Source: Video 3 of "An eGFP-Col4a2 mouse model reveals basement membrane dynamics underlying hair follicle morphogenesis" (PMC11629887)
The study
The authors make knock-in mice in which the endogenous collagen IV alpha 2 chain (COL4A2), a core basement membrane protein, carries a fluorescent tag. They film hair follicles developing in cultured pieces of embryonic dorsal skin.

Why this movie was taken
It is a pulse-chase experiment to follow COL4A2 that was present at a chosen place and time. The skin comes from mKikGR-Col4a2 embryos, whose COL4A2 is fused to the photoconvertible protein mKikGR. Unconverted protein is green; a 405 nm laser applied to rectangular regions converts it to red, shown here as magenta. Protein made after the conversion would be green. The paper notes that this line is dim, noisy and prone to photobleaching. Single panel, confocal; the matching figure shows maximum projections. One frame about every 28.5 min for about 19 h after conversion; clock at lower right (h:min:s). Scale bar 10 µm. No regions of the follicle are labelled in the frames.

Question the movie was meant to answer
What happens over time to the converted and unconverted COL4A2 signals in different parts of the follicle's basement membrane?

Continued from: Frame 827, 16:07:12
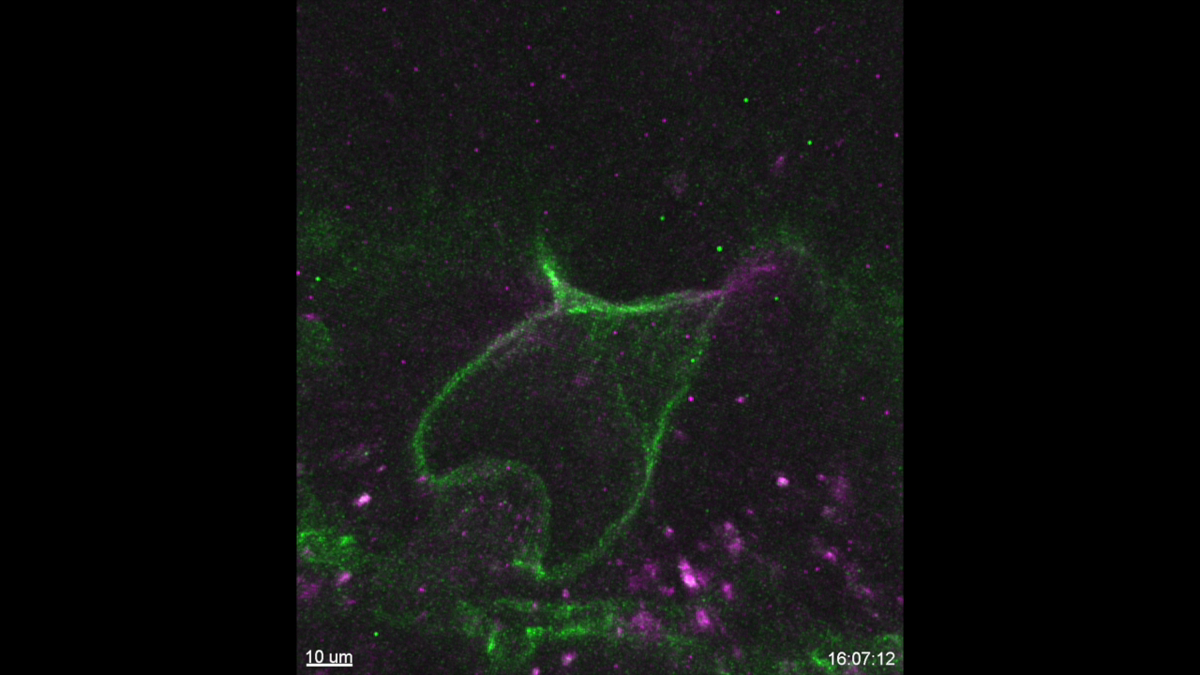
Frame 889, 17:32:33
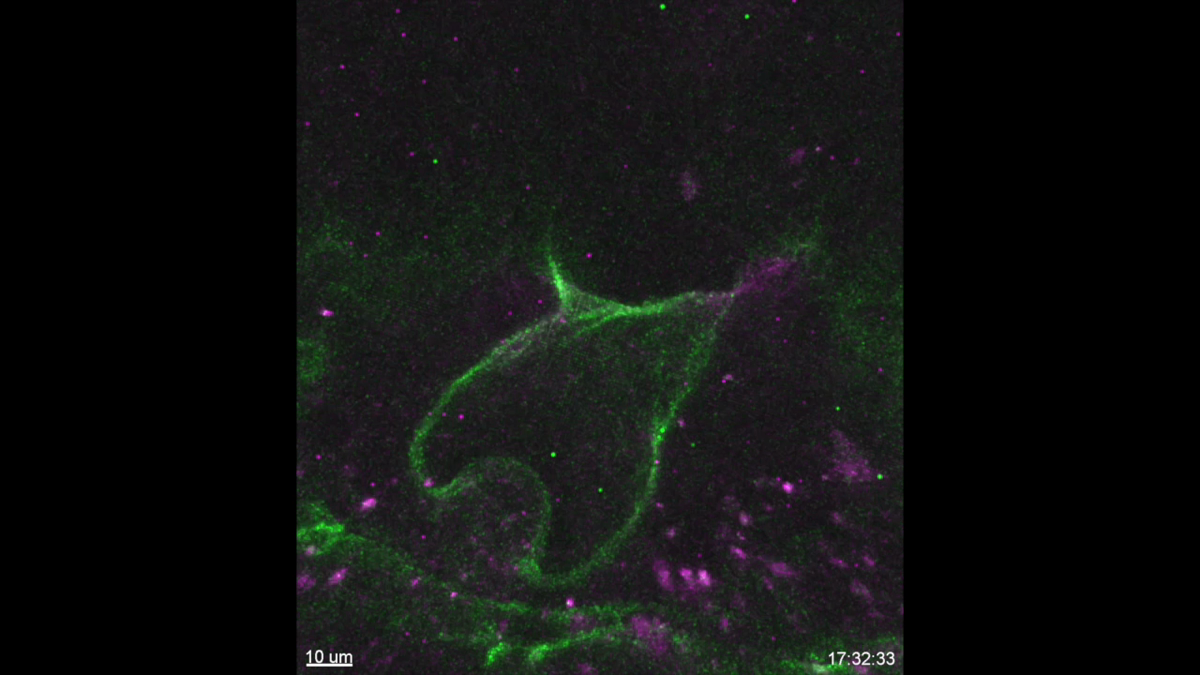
The follicle's epithelium probably surrounds the hollow on more than one side, making it a pocket rather than a simple notch. Through 16:35 and 17:04 a broad outer band of unconverted COL4A2 crosses its mouth while a faint curved inner edge persists, so the pocket looks almost closed; by 17:32 one rounded edge remains. The column above the neck strengthens and then shortens in step, so this is depth alternation, not closing and reopening. Speckle inside fits condensate cells, still unlabelled.

From 16:35 the near rim sits 1–3 µm deeper than before, and by 17:32 it hooks further around the pocket while its roof barely moves, leaving the pocket about 16 µm deep. Because the lower rim persists across that depth alternation, epithelium wrapping the condensate is becoming the better reading. The main lobe gains only about 1 µm.

The far neck keeps a faint, mainly converted signal. Beside the hollow the border holds even as the sheet sharpens and blurs, and the marked flank is now about two-thirds unconverted, in line with continuing addition. The mixed neck end opens into strands again, as folds would.

The presumed vessel now continues into a long, sloping strand, supporting a connected vessel.

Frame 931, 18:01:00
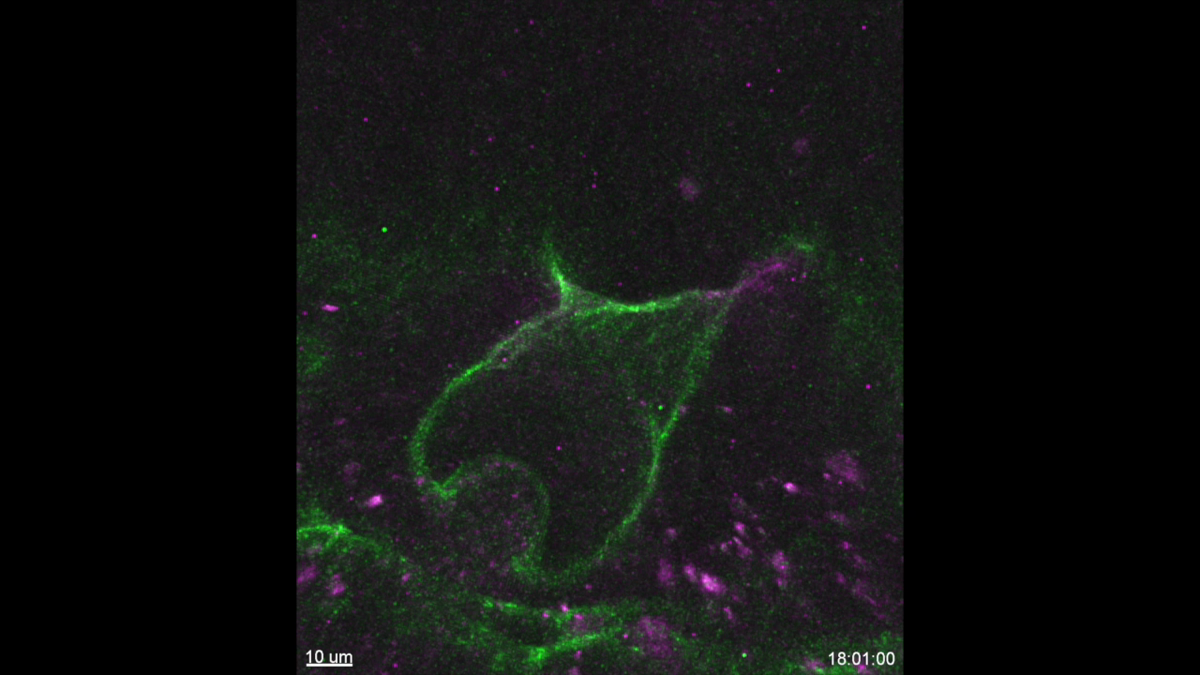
The follicle keeps its cupped shape, and the near rim's deeper, hooked position persists, with its tip now more sharply angled into the pocket. This supports epithelium curling around the presumed condensate, but only modestly in this step: the pocket's wall is still a single edge and the column above the neck has changed little, so depth has hardly been tested. The main lobe does not advance.

On the opposite flank, a short inner strand of unconverted COL4A2 forks off again, as expected of a curved wall seen obliquely. Beside the hollow, the marked flank, now about two-thirds unconverted, separates into two strands while its border holds, and the mixed neck end draws back together. Folding explains these changes of shape, but not the flank's changed composition since conversion. The far neck stays mainly converted, though faint.

The presumed vessel's sloping strand becomes patchy. Dermal clumps near the lobe regroup, but the separate bright body farther out barely moves, so motile and resident sources probably coexist.

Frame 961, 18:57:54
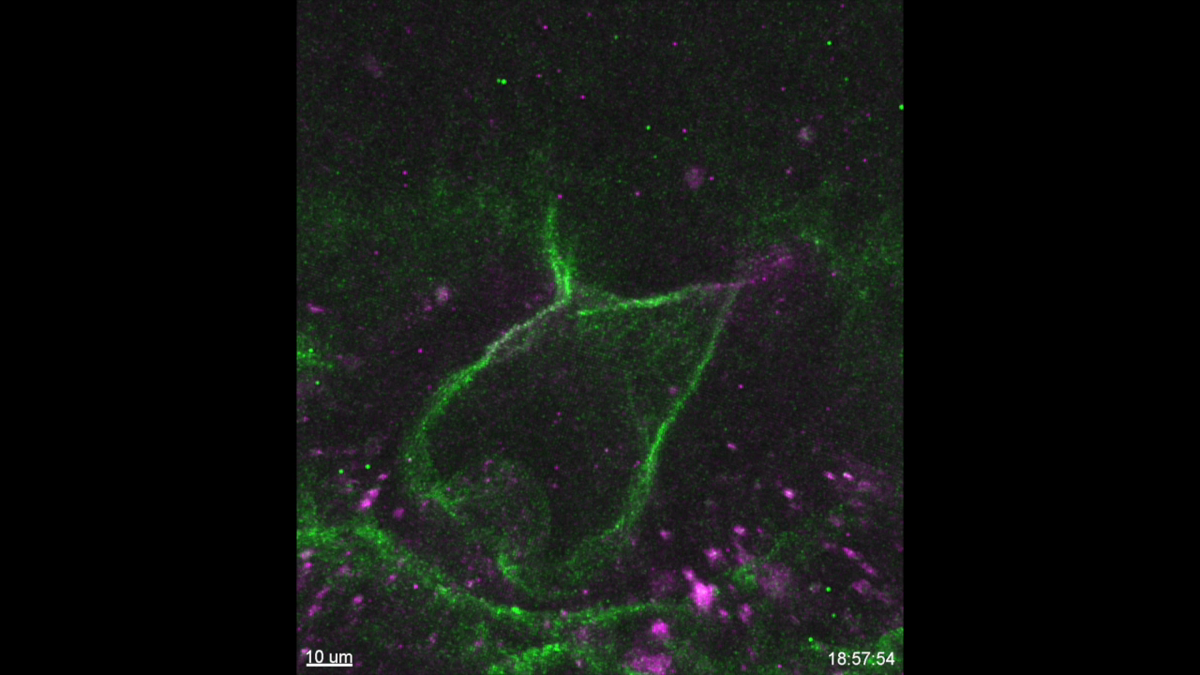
The follicle's pocket now looks more enclosed: its mouth narrows from roughly 22 to 13 µm as the near rim hooks about 5 µm deeper, while its roof barely moves. The rim's hook has now lasted four frames, which favours epithelium wrapping the presumed condensate. Most of the narrowing comes after 18:29, as the column above the neck lengthens, the pocket wall fades and the presumed vessel becomes one long band, so depth contributes. Yet the mouth is also narrower than at 16:35, when the sheet was imaged at a similar depth, so some is probably real. The same caution covers the lobe's apparent 2–3 µm advance.

After 19 h, the far neck is faint and diffuse but still mainly converted, so little new COL4A2 has joined it. The flank beside the hollow keeps a converted strand with its border little moved, but unconverted protein now makes up about two-thirds of the signal: long-lived, cross-linked collagen IV to which more has been added. The lower lobe, which began with a weak converted patch, now shows almost only unconverted protein, and the neck's middle is mainly unconverted. Addition of new collagen, fastest toward the lower end, is the best reading. Converted signal has faded even at the far neck, where little was added, so its loss elsewhere cannot be read as removal.

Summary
The follicle is an epithelial peg growing into the dermis within a flexible basement membrane. At 0:00, converted COL4A2 marked the upper flanks, the neck and one side of the lower end. The marked regions kept their borders and did not visibly spread along the sheet, but from about 4–5 h unconverted COL4A2 rose inside them. One lower wall, already slightly hollow at 0:00, deepened steadily from about 6–7 µm (2:50) to about 9 µm (6:09), 12 µm (11–14 h) and 15–16 µm (from 16 h), and by 18:57 it was a pocket with a hooked rim, probably holding dermal condensate.

Growth was too slow to see from frame to frame but is clear cumulatively. From 5:12 to 18:57 the lobe's end moved roughly 8–9 µm deeper relative to the middle of the neck, and the pocket's near rim moved about 10 µm or more. Many short-term changes reflected an alternating imaged depth; dermal clumps probably included motile and resident cells.

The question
Largely answered for addition, less so for removal. Regions differ in how fast unconverted COL4A2 joins the marked membrane. The marked lower patch becomes half unconverted by about 7 h and almost wholly so by 19 h. The upper flanks reach half by about 12–14 h and end about two-thirds unconverted or more. The neck's middle, mixed from the start, follows the same course from about 3 h. The far neck, toward the interfollicular membrane, gains almost none and stays mainly converted. The never-converted stretch of the opposite flank keeps about the same brightness for most of the film, so these gains are not just focus or display. A companion film of bleached COL4A2 in another follicle agrees: gaps on the condensate-facing wall and lower flank refill to over half of the neighbouring signal within 5–6 h, while the gap at the follicle–epidermis junction stays almost empty.

The converted signal itself fades to roughly 20–40% in every region, with half-times of about 8–13 h, including the far neck where little is added. Bleaching and depth could explain much of that, so regional removal is not shown. Old collagen retained in place with new collagen added among it, fastest toward the lower end, is the best reading. Bleaching of embryonic mouse skin elsewhere found little mobile collagen IV over minutes (PMC10557719), which fits slow insertion rather than flow along the sheet.

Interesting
1. Beside the pocket, the converted flank stays about 20 µm long from 5:12 to 18:57, while the unconverted stretch to the rim grows from roughly 18 to nearly 40 µm without dimming. Expansion may be concentrated in the lower sheet and supplied by new COL4A2. Moderate confidence, given projection. Test with small converted landmarks tracked in 3D and secretion blocked.

2. The pocket's rim curls around an unlabelled, finely speckled space. The epithelium is probably wrapping condensate cells, which have a collagen IV basket in other mouse skin (PMC10557719), with local membrane renewal permitting the bend. Good confidence for the shape, moderate for the condensate, low for the cause. Test with a condensate marker, ablation and matrix-protease inhibition.

3. Unconverted COL4A2 outlines paired, branching walls in the dermis (14:41), and by 18:57 a long band runs close beneath the lobe. A vessel is probably lying alongside the follicle, as in companion films. Good confidence for a vessel, low for an active approach. Test with an endothelial reporter in volumetric imaging.

